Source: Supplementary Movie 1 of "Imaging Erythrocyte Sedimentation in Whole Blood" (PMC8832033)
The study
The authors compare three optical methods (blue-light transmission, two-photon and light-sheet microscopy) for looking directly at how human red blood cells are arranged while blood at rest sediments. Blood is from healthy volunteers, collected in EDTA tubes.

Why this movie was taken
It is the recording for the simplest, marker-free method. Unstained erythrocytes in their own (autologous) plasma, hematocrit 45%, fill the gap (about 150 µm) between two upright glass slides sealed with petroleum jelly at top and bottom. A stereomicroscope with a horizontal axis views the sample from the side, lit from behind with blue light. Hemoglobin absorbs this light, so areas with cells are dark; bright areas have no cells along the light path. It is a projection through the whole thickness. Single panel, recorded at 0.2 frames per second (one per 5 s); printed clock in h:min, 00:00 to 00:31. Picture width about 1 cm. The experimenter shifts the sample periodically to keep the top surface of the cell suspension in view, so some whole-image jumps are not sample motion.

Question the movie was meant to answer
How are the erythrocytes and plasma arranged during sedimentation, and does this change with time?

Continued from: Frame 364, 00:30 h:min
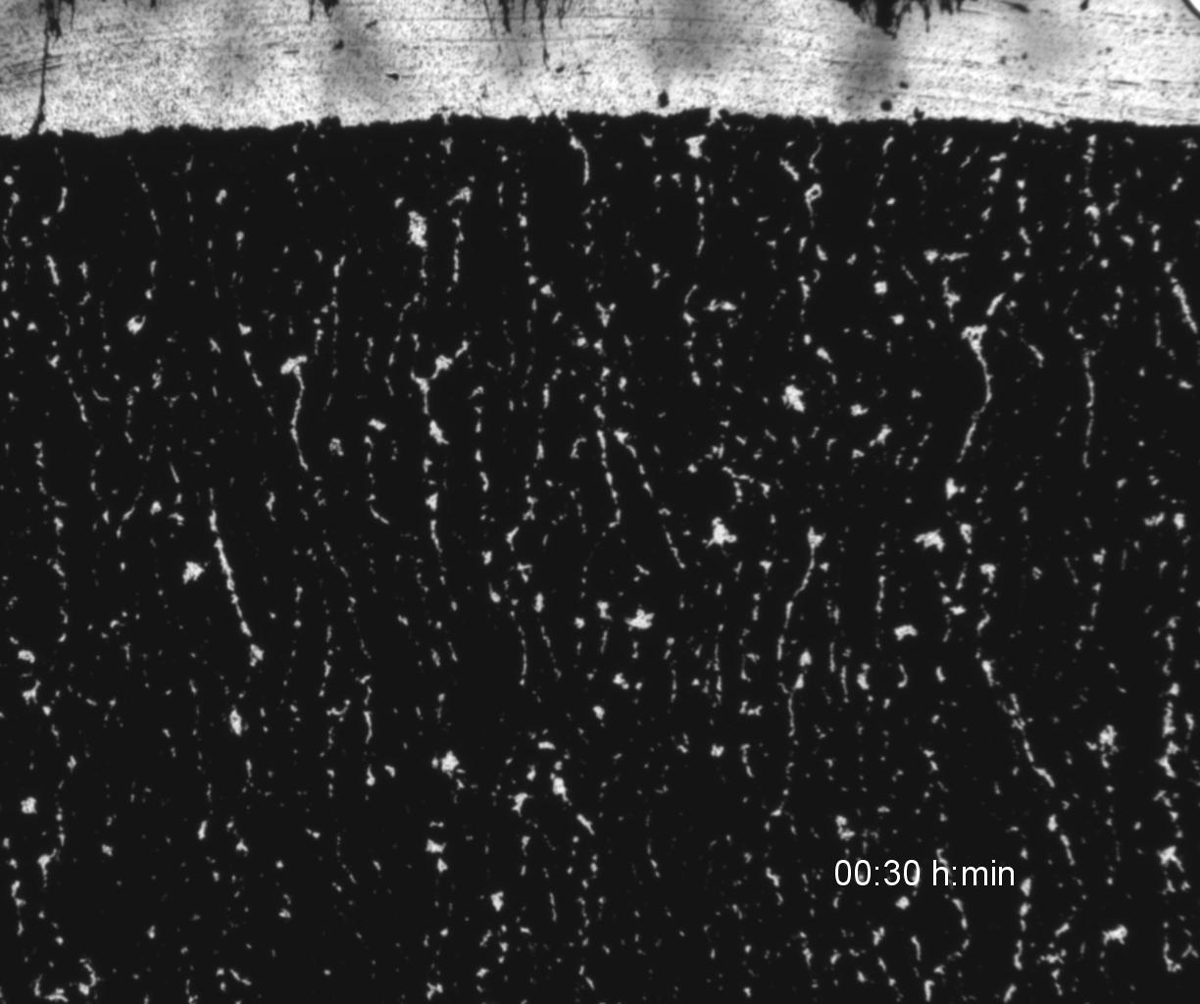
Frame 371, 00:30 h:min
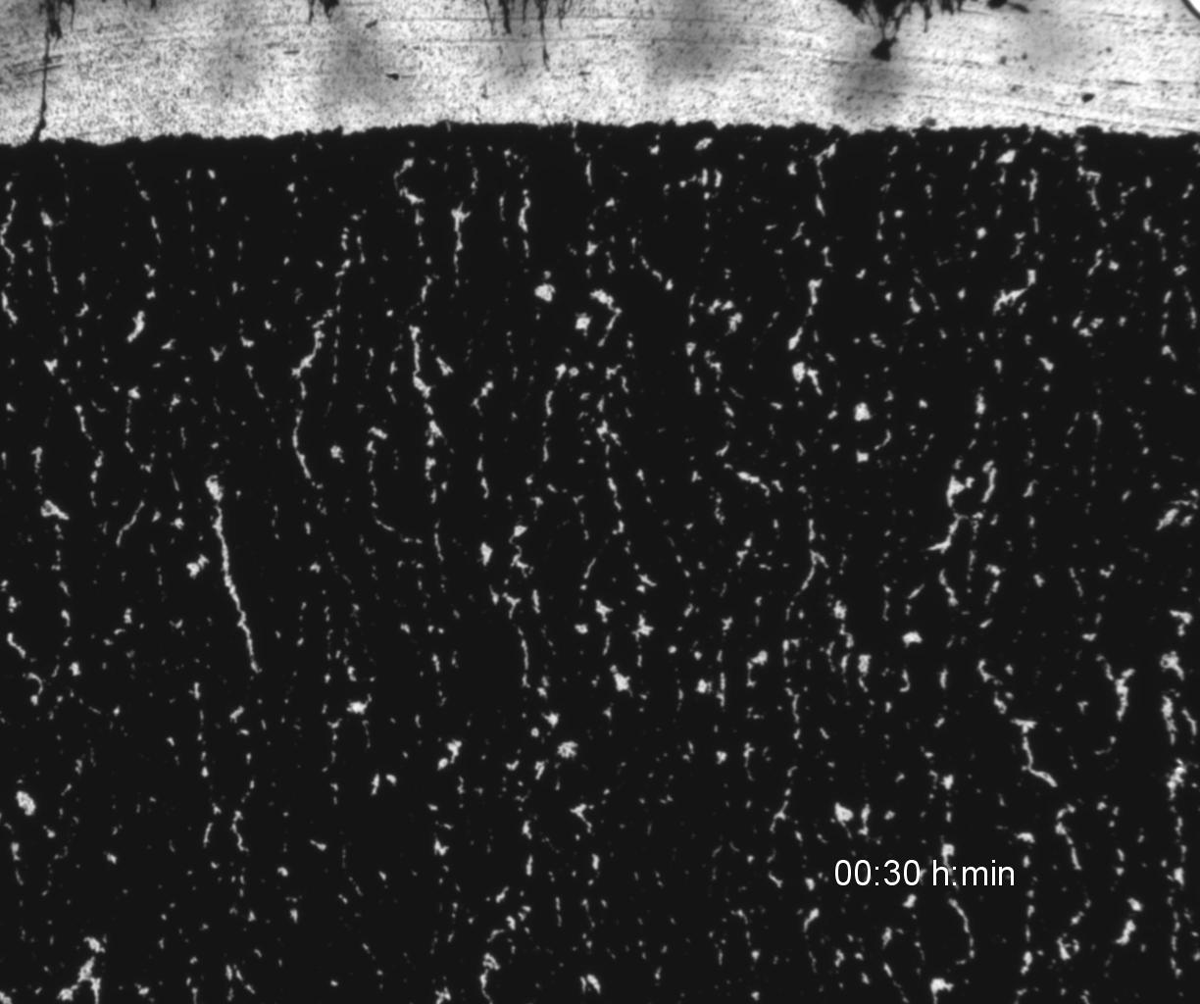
The erythrocyte network keeps collapsing at about 2 µm/s, its surface losing roughly 70 µm in 35 seconds, so the earlier speed-up has not visibly continued.

On the right, one forked track shows discharge and refilling in sequence. The stem below the fork breaks first, the fork's plasma shifts into its oblique upper branch, and a short path beyond it lengthens as that branch then shrinks. Meanwhile, separate pockets beneath the old stem join into a new branched pocket. Plasma leaving upward probably lowers local pressure, letting rouleaux narrow the stem until plasma from deeper cells reopens the track.

Left of centre, a pocket spreads upward into a winding, nearly continuous channel almost 2 mm long. A neighbouring long channel stays open while its upper end swells, so plasma probably still reaches it but is held by tightly bound cells above.

Above, a clump of cells has begun to sink from the seal but still hangs on thinning strands. It creeps down at about 15–20 µm/s, already several times faster than the network, and cell adhesion in the strands probably still holds it back.

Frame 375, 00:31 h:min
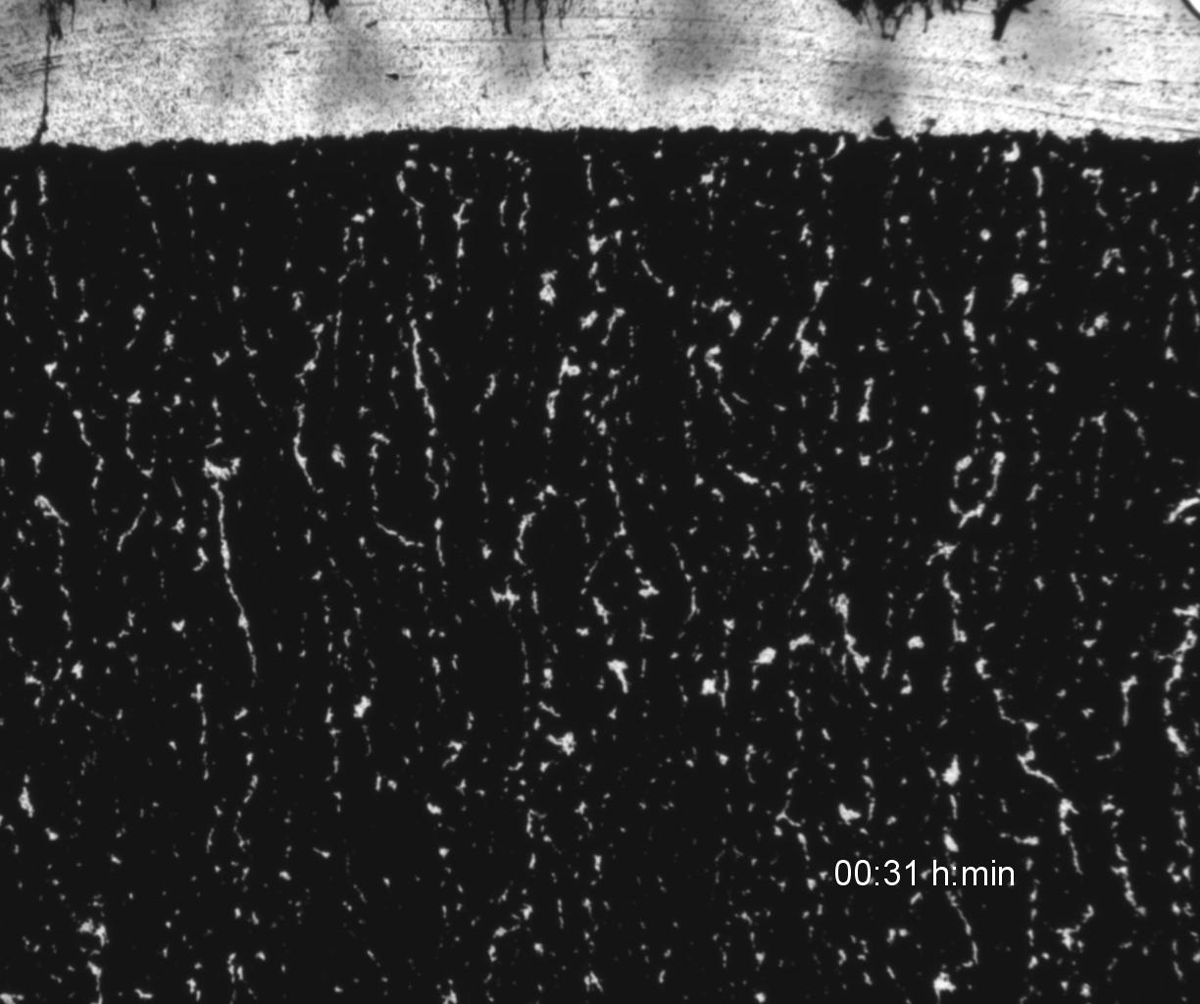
The erythrocyte network ends the recording still collapsing at about 2 µm/s, its surface losing roughly 40 µm in 20 seconds while plasma keeps pulsing through its tracks.

The bulging clump of aggregated cells now breaks from the seal and falls about 0.6 mm in roughly 15 seconds (about 40 µm/s), landing on the surface. It sinks some 20 times faster than the network, as expected of cells that need not squeeze plasma through their own pores.

On the right, the forked pocket's wide left arm thins and the fork opens into a U as its stem breaks away. Below, two tracks join into a winding, nearly continuous channel about 2 mm long, again suggesting refilling from deeper cells.

Left of centre, the long winding channel fragments in its upper part. Its neighbour's top spreads sideways and faint gaps appear above it, so plasma is probably still dammed by tightly bound rouleaux that are starting to yield.

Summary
Resting erythrocytes probably stack into rouleaux that join into a network through the blood. This network sinks under its own weight only as fast as plasma escapes upward through it. The cells looked evenly dispersed at 00:00, though the suspension drifted slowly upward and fanned out beneath the seal, probably leftover flow from filling. After about four quiet minutes, plasma-rich gaps multiplied between 00:05 and 00:07, then lined up into near-vertical beaded tracks by 00:10. Plasma began collecting under the seal around 00:11–00:13 and formed a nearly continuous layer by 00:16. Tracks worked in pulses: pockets rose at roughly 6–25 µm/s, gaps fused briefly into channels up to 2 mm long (first at 00:14), then broke back into beads, probably as plasma moved on and rouleaux leaned back in. Some tracks merged into shared outlets. After 00:20 more tracks appeared, and the cell surface sank faster, from about 1 to 2 µm/s by 00:30. Bends in the tracks sank and spread sideways with the cells, so the paths belong to the collapsing network. At 00:31 it was still draining.

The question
The movie answers partly: clearly for the large-scale arrangement, not for single cells. Erythrocytes form a dense, connected-looking mass crossed by plasma-rich, near-vertical tracks, under a growing plasma layer; this fits a gel-like network better than separate sinking aggregates, which here fell far faster when free. This arrangement changes with time: uniform (00:00), beaded tracks and a patchy plasma layer (00:14), a continuous layer and branching outlet (00:18), tracks more than 7 mm below the layer (00:20), and a denser set of longer, winding tracks under a plasma layer over 1 mm deep (00:31). Rouleaux themselves are not resolved. Because light crosses the whole thickness, overlapping cells can hide narrow paths, and depth, true channel width and some junctions remain uncertain. In the same study's two-photon movie, branching plasma channels stay continuous for over 15 minutes in one plane, so beaded tracks here need not be closed.

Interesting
1. Channels widen and narrow in pulses, with discharge often preceding refilling from below. Weak rouleaux bridges may act as pressure-released valves, or lasting channels may only vary in width. I am fairly confident of the pulses, less of the mechanism. Tracer beads in plasma with fast light-sheet imaging would show flow through bridges; washing cells into protein-free buffer, or adding fibrinogen, would change bridge strength.

2. Collapse speeds up as tracks multiply. More tracks may make the network more permeable, but coarsening rouleaux could cause both. The upward drift also faded, and deep cells sped up about as much as the surface, so less opposing flow could contribute. The speed-up is fairly sure, its cause uncertain. Counting tracks against sinking speed across hematocrits and fibrinogen levels, and in chambers left still longer, or thicker to check wall effects, would help.

3. Cell clumps cling beneath the seal, some as hanging strands, and several fell at 25–40 µm/s, over ten times faster than the network. They are almost surely aggregates; adhesion to petroleum jelly or trapped bubbles is a guess. Another sealant, bubble-free filling and high-magnification imaging would test this.

